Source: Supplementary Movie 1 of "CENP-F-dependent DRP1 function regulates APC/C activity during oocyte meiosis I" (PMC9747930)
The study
The authors work with mouse oocytes maturing in culture and test whether DRP1, a protein known for its role in mitochondrial fission, has a role in meiosis I. They remove proteins acutely with Trim-Away, in which TRIM21 mRNA is injected together with an antibody against the target, or they overexpress proteins by mRNA injection.

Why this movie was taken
It is the control for the DRP1 Trim-Away movies. One live oocyte injected with TRIM21 mRNA plus non-specific IgG, and with mRNA for eGFP-cyclin B1, is shown in a single panel. Green is eGFP-cyclin B1; brightness reports the amount of the tagged protein. No DNA, spindle or membrane marker is shown. The oocyte was filmed on a confocal microscope with a 40× objective at 37 °C. The printed clock gives time after nuclear envelope breakdown (h:m), from 00:00 to 12:00; frames appear to be roughly half an hour apart (inferred). No scale bar is visible in the frames supplied.

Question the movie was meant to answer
How do the level and distribution of eGFP-cyclin B1 behave over time in a control oocyte after nuclear envelope breakdown?

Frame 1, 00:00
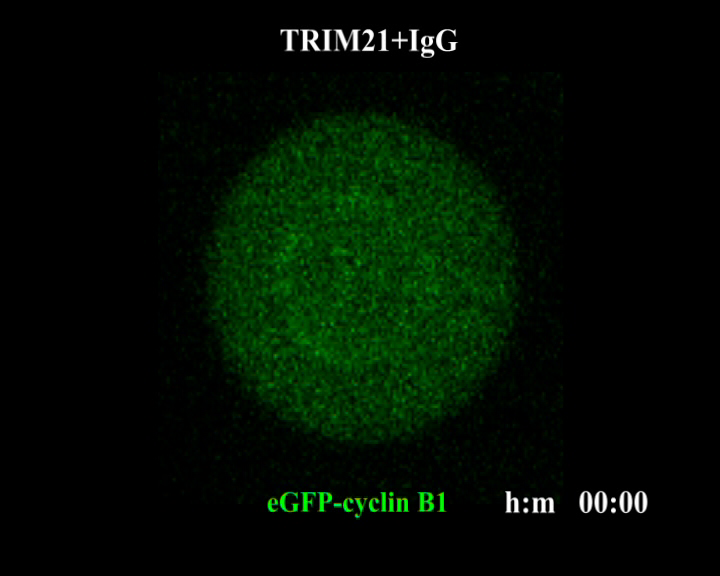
The mouse oocyte has just re-entered meiosis: its nuclear envelope has broken down, by the movie's clock, and it must now build a spindle, attach its paired homologous chromosomes and send one set into a small polar body. Cyclin B1 drives this by binding and activating CDK1. In mouse oocytes generally, cyclin B1 accumulates over several hours through ongoing translation that outpaces destruction. Once the spindle checkpoint is satisfied, APC/C ubiquitinates cyclin B1 for proteasomal degradation, CDK1 activity falls, and anaphase I and polar body extrusion follow. Here the eGFP fusion, translated from injected mRNA, serves as a readout of that balance. TRIM21 with non-specific IgG has no intended target to destroy, so this oocyte sets the baseline for testing whether loss of DRP1 alters cyclin B1 turnover and meiosis I.

At this moment the oocyte holds a modest pool of eGFP-cyclin B1, dim but clearly above the surrounding background. The protein is spread through the whole round cell, with only faint unevenness and no sharply bounded bright or dark nucleus, which fits mixing of nuclear and cytoplasmic contents after breakdown. The grain is probably detector noise at low signal, so I would not read it as cyclin-bearing structures. No polar body is visible.

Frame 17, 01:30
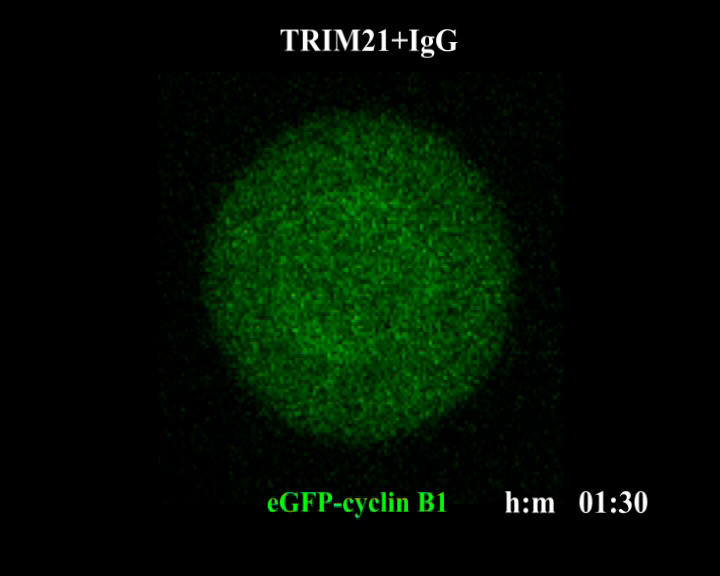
The oocyte is in early prometaphase I and has begun, slowly, to gain eGFP-cyclin B1: the whole cell is slightly brighter than at breakdown, by a small step that builds gradually rather than as a jump. The likeliest reading is that translation is modestly outpacing APC/C-driven destruction, so CDK1 can be kept active while the spindle assembles. The signal reports only the tagged protein, so continued translation of the injected mRNA could account for the rise without endogenous cyclin B1 changing equally.

Cyclin B1 remains spread through the cell, but the interior is now a little brighter than the periphery, with soft patches that recur in roughly the same places. They may reflect cyclin B1 enriched around the chromosomes and forming spindle, or organelles displacing cytosol elsewhere; without a DNA or spindle marker I cannot tell. The oocyte stays round, with no polar body and no sign of net cyclin loss.

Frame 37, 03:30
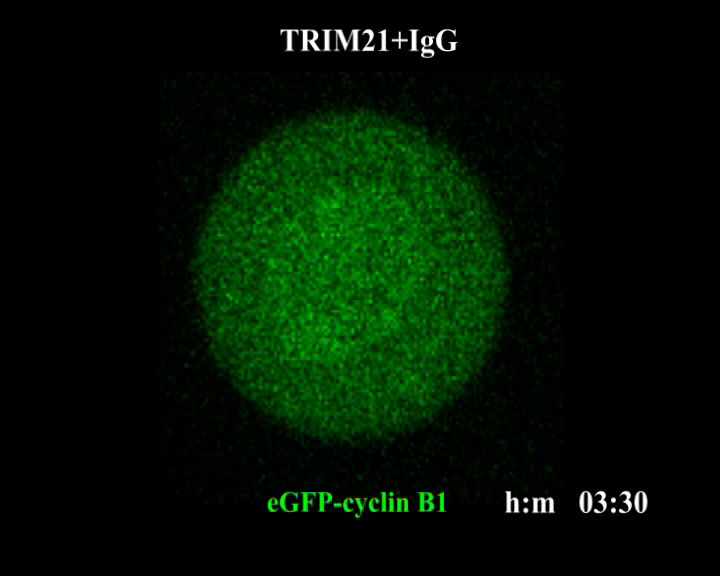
The oocyte is still accumulating eGFP-cyclin B1, with the whole cell brightening by small steps over these two hours and no sustained dip; it now carries a little under half as much again as at breakdown. Synthesis therefore still modestly exceeds destruction. In mouse oocytes generally, the spindle is becoming bipolar at about this stage, while chromosomes that lack stable attachments keep the checkpoint active. That restrains APC/C, so probably only slow cyclin turnover is occurring here. More cyclin need not mean more kinase activity: in other work, cyclin B1 comes to exceed CDK1 severalfold and CDK1 activity stays steady through prometaphase (PMC6416240), so much of this gain may be cyclin with no CDK1 partner. Continued translation of the injected mRNA may contribute to the rise.

Cyclin B1 remains mostly diffuse, slightly richer in the interior than near the cortex. The soft interior patches persist, shifting a little, but they do not sharpen into a spindle-like outline. Similar patches were already present at 01:30, early for a bipolar spindle, which weakens the spindle interpretation and makes uneven cytoplasm or organelles somewhat more likely. The oocyte stays round with no polar body, so nothing suggests that anaphase has begun.

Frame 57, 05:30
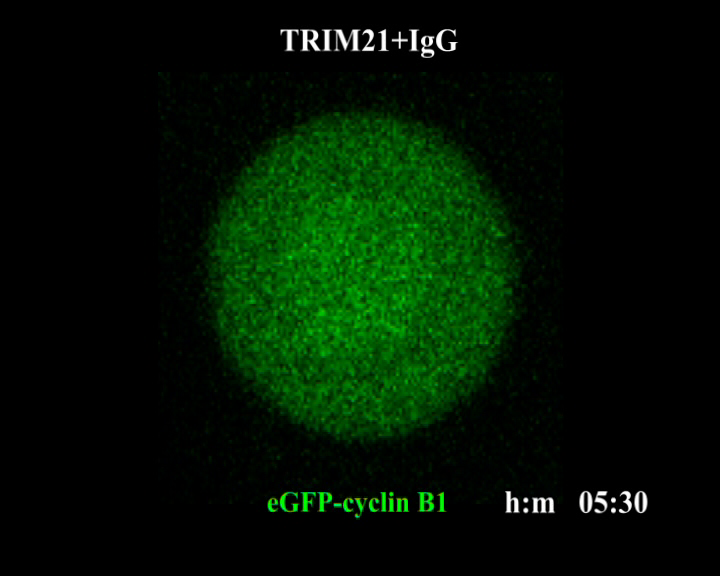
The oocyte has finished its slow gain of eGFP-cyclin B1 and is at the top of its curve. The whole cell kept brightening by even half-hourly steps to 04:30, gained little more by 05:00, about a tenth above 03:30, and is a shade dimmer at 05:30. Synthesis and destruction of the tagged protein have therefore come close to balance only in the last hour, and the balance may just be tipping, although a change this small could be noise. In mouse oocytes generally, the spindle is bipolar by this stage and chromosomes are still aligning and stabilising their attachments. Here the checkpoint is probably still restraining APC/C enough to keep CDK1 active, though a steady total could also hide some turnover matched by translation of the injected mRNA.

Cyclin B1 stays diffuse, but the separate interior patches have blended into one broad, soft-edged brighter region, with the periphery still somewhat poorer. Slow cytoplasmic or organelle rearrangement could do this, as could movement relative to the optical section; the region is too broad and ill-defined to call a spindle. The oocyte shows no polar body or cortical bulge, so there is no sign of anaphase I.

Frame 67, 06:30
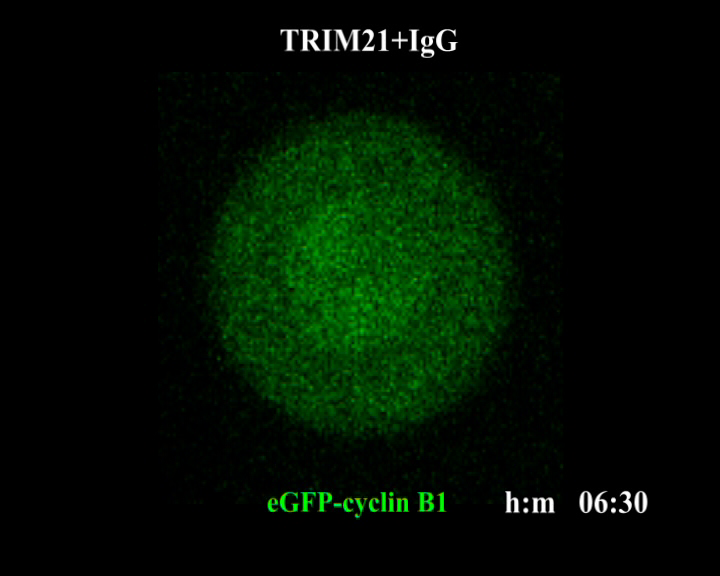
The oocyte has now passed its cyclin peak and is losing eGFP-cyclin B1: the cell dims by about a tenth at 06:00 and by about a quarter, relative to 05:30, at 06:30. Destruction of the tagged protein now probably exceeds its synthesis, as expected when rising APC/C activity sends cyclin B1 to the proteasome. Bleaching alone fits poorly, because the signal rose or held during earlier filming, but a small focus drift could contribute. In mouse oocytes generally, cyclin B1 loss starts about three hours before anaphase I, and an early fraction not bound to CDK1 is destroyed while bound cyclin keeps the kinase active (PMC6416240). This fall therefore does not show that the checkpoint is fully satisfied or that CDK1 has dropped.

The oocyte loses nearly as much signal from the brighter interior region as from the periphery, so the interior's surplus stays almost the same and merely stands out more against a dimmer background. Cyclin that was simply more concentrated there should lose more than the surroundings. The pattern suggests instead that an even cyclin loss is uncovering a fixed signal, perhaps autofluorescent organelles, although local retention of cyclin is still possible. The oocyte is still round, with no polar body.

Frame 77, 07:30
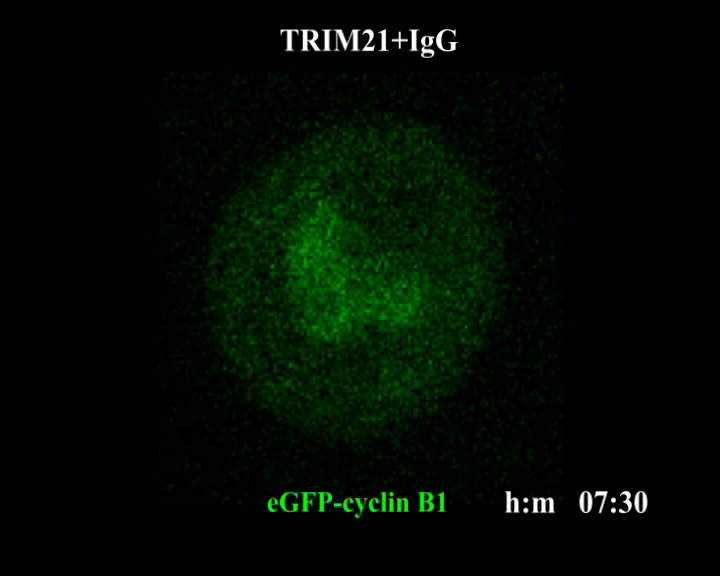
The oocyte is now in sustained net loss of eGFP-cyclin B1: it dims by 07:00 and again by 07:30, so the earlier fall was not a passing focus drift. The general cytoplasm has lost more than half its signal since 05:30. This fits continued APC/C-driven proteolysis as the checkpoint relaxes, although the movie does not show checkpoint state or CDK1 activity.

The interior declines less and is drawn in to a bent, two-armed bright region, while the gap between its arms is as dim as ordinary cytoplasm. Its surplus over the cytoplasm does not fall as cyclin is lost and even rises a little as the region narrows, which looks like a stable signal being gathered rather than cyclin escaping destruction. Mitochondria are the likeliest source, through their own flavin fluorescence. In other mouse oocytes they gather around the meiosis I spindle, then crowd behind it as it migrates, leaving its leading end bare (PMC6959240). By that guess, the unseen spindle would lie in the gap between the arms. Cyclin held on organelles is not excluded, but the bent shape is not a spindle barrel.

The oocyte has become slightly longer along the axis through the gap. No polar body or clear cortical protrusion is visible, so there is still no firm evidence of anaphase I.

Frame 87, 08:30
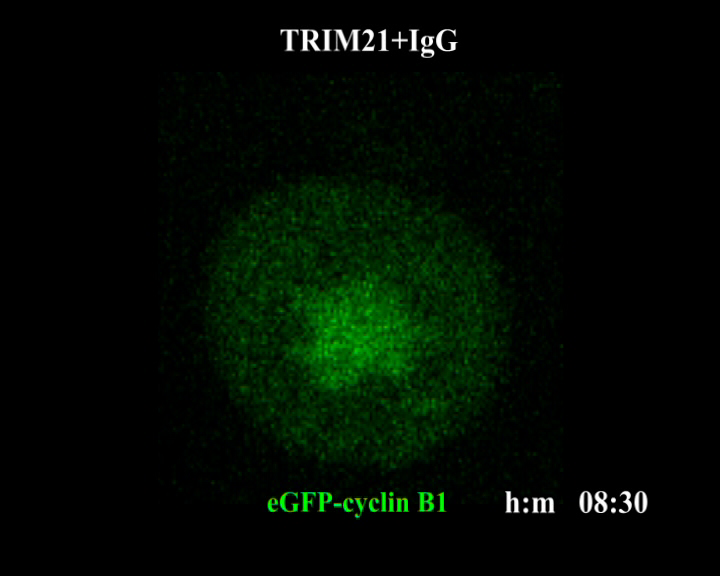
The oocyte has probably entered anaphase I and begun extruding its polar body. Between 07:30 and 08:30 one end of the cell draws in by two steps, partly because the whole oocyte moves away from that side, and its cross-section shrinks by about 7% while its width hardly changes. A slightly elongated oocyte becomes nearly round with a flattened shoulder. A very faint haze beyond that end may be a cyclin-poor polar body, but I see no bounded cell, and rotation or an altered optical section could mimic this. In hindsight, the elongation at 07:30 may already have been early anaphase.

The general cytoplasm reaches its lowest eGFP-cyclin B1 at about 08:00, somewhat over a third of its peak, and is already slightly brighter at 08:30. Net destruction has therefore stopped and synthesis may be taking over again, at about the time the polar body forms.

The two arms collapse into a compact, brighter mass that moves away from the extruding end, toward the opposite side of mid-cell. An anaphase spindle should instead lie near the extruding cortex. The mass gets brighter mainly as it gets smaller, which fits organelles, probably mitochondria, packing together and staying in the oocyte as the spindle divides, though retained cyclin is unproven rather than excluded.

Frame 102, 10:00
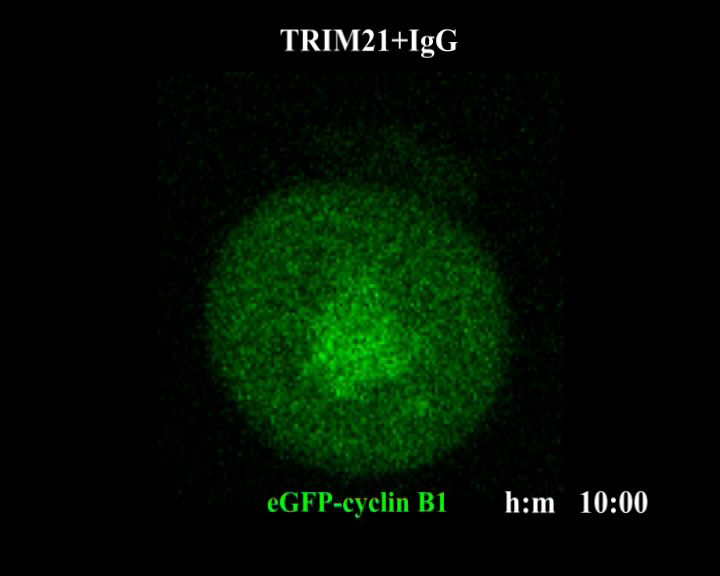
The oocyte is rebuilding eGFP-cyclin B1, as expected on the way into meiosis II: the general cytoplasm, already edging up at 08:30, brightens steadily through 09:00 and 09:30 and by 10:00 has doubled from its low near 08:00. Synthesis again exceeds destruction, so APC/C activity has probably fallen. In mouse oocytes generally, Emi2 restrains APC/C after meiosis I, letting cyclin B1 and CDK1 activity recover without a nucleus re-forming. Neither is measured here, and the injected mRNA probably contributes to the rise.

The faint haze beyond the flattened shoulder becomes a broad cap by 10:00, strengthening the case that this is a polar body and that anaphase I occurred. It is much dimmer than the oocyte, through less tagged cyclin or an off-centre optical section.

The central mass keeps its place and rough shape. It brightens by about the same amount as the cytoplasm around it, so it stands out proportionally less while its surplus stays nearly constant. That is what a stable, autofluorescent organelle cluster beneath a rising diffuse cyclin pool would give, although retained cyclin remains possible.

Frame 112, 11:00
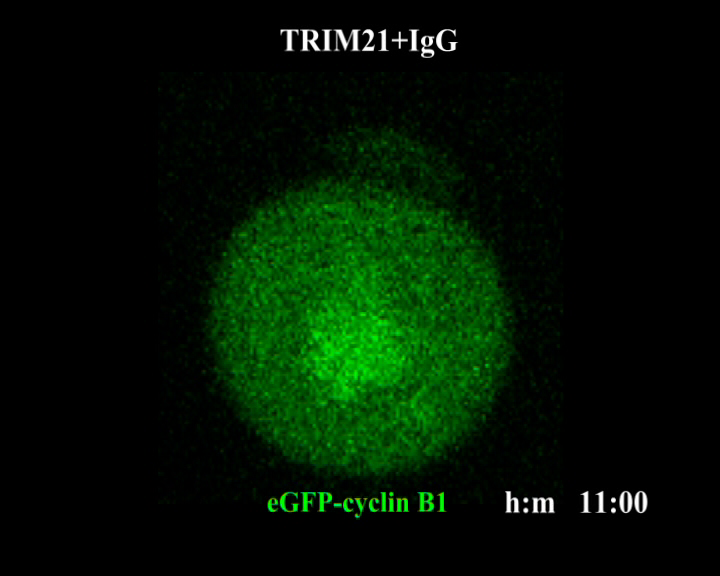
The oocyte keeps rebuilding eGFP-cyclin B1 after meiosis I: its general cytoplasm brightens again through 10:30 to 11:00, with no sign of a second round of net destruction. Synthesis still exceeds degradation, as expected if APC/C is being held in check while CDK1 activity recovers for meiosis II. The movie measures neither, and continued translation of the injected mRNA probably adds to the rise.

The cap is now brighter, with a clearer curved outer edge and a dim boundary separating it from the oocyte, which makes a polar body more convincing. It may be gaining cyclin by translating inherited mRNA or by exchange through a still-open midbody, although a better-centred optical section could also sharpen and brighten it.

The central mass stays in place and brightens modestly as the cytoplasm around it rises. That fits rising diffuse cyclin superimposed on a stable organelle signal, but retained cyclin is not excluded. No distinct enrichment marks a meiosis II spindle beneath the polar body, so spindle assembly cannot be judged here.

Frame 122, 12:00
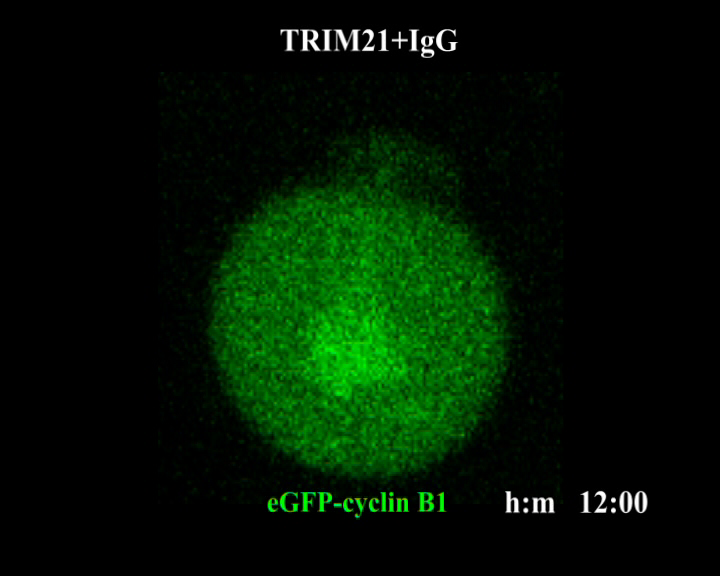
The oocyte is still rebuilding eGFP-cyclin B1 as the movie ends: its general cytoplasm is about an eighth brighter at 12:00 than at 11:00 and now exceeds its meiosis I peak. No second wave of net destruction appears, so synthesis probably still exceeds degradation, though the gain per half hour is shrinking. In mouse oocytes generally, Emi2 keeps APC/C restrained so that CDK1 can hold the egg at metaphase II until fertilisation. This oocyte fits that course, but without DNA or spindle markers the arrest itself is not shown, and injected mRNA may lift the final level.

The presumed polar body stays beside the oocyte, dimmer and neither growing nor being reabsorbed, which supports completed extrusion. Its boundary with the oocyte is less distinct at 12:00, more likely from the optical section than from fusion.

The central mass stays put and its surplus over the cytoplasm hardly changes from the preceding hours, as expected for a stable organelle signal lying under a diffuse cyclin pool that is still rising.

Overall, this control shows slow accumulation to a peak near 05:00, cytoplasmic loss to about 08:00, then recovery past the first peak.

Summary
A mouse oocyte times meiosis I by balancing cyclin B1 synthesis against its APC/C-driven destruction. Cyclin B1 activates CDK1 while the spindle forms. Once the checkpoint relaxes, cyclin loss permits anaphase I and polar body extrusion, and cyclin must then recover for meiosis II. These mechanisms come from other work; the movie shows only tagged protein and cell shape.

This oocyte began with a modest, diffuse eGFP-cyclin B1 pool at 00:00 and accumulated it steadily to a peak near 05:00, about 60% brighter. It dimmed slightly by 06:00 and clearly by 06:30–07:30, and its cytoplasm reached a low near 08:00, somewhat over a third of the peak. One end drew in between 07:30 and 08:30, probably as polar body extrusion began. The dim cap beyond the flattened cortex was broad by 10:00 and convincing as a polar body by 11:00. Cytoplasmic cyclin recovered from about 08:30 and by 12:00 exceeded its first peak. An interior region stayed bright throughout the loss, first two-armed and later compact.

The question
The movie answers the question partly: clearly for the overall course of cyclin, less so for its distribution. The level rises (00:00 to 05:00), turns over (05:00 to 05:30), falls (06:00 to 08:00) and recovers without a second fall (08:30 to 12:00). The protein is nearly uniform at first, but loss from the general cytoplasm uncovers a two-armed interior region at 07:30, compact by 08:30 and still present at 12:00. Its surplus over the cytoplasm does not follow cyclin: it is steady as cyclin falls to 06:30, grows as the region compacts, and is steady again as cyclin recovers. A stable organelle signal explains this most simply, but the movie cannot prove it. The exact time of anaphase, CDK1 activity and metaphase II arrest are also unresolved. This is one oocyte, in what is probably a single optical section, and its brightness is display brightness rather than calibrated protein.

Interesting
First, the interior mass resists the loss seen elsewhere (07:30) and persists to 12:00. It probably consists of clustered mitochondria with flavin autofluorescence. In other work mitochondria surround the meiosis I spindle and crowd behind it as it migrates (PMC6959240), which suits the two-armed shape, and another control oocyte of the study shows a bright arc around a dim centre. I am confident it exists and moderately confident of its identity; cyclin held on organelles remains possible. Imaging oocytes without eGFP, adding mitochondrial, ER and spindle markers, and photobleaching the mass would separate these.

Second, cyclin is clearly falling by 06:00, about two hours before the probable extrusion, with the peak about three hours before. Early destruction of cyclin not bound to CDK1 could allow this without immediate CDK1 loss: in other mouse oocytes cyclin loss starts about three hours before anaphase, while CDK1 activity declines only in the last hour (PMC6416240). I am fairly confident of the order, less of the mechanism here. A CDK1 activity sensor, a non-binding cyclin mutant and a DNA marker would test it.

Third, the presumed polar body brightens between 10:00 and 11:00 and remains visible at 12:00. It may translate inherited mRNA or exchange protein through an open midbody. My confidence is low, because a shifting optical section could mimic this. Full z-stacks with a membrane marker, plus photobleaching the polar body, would test it.

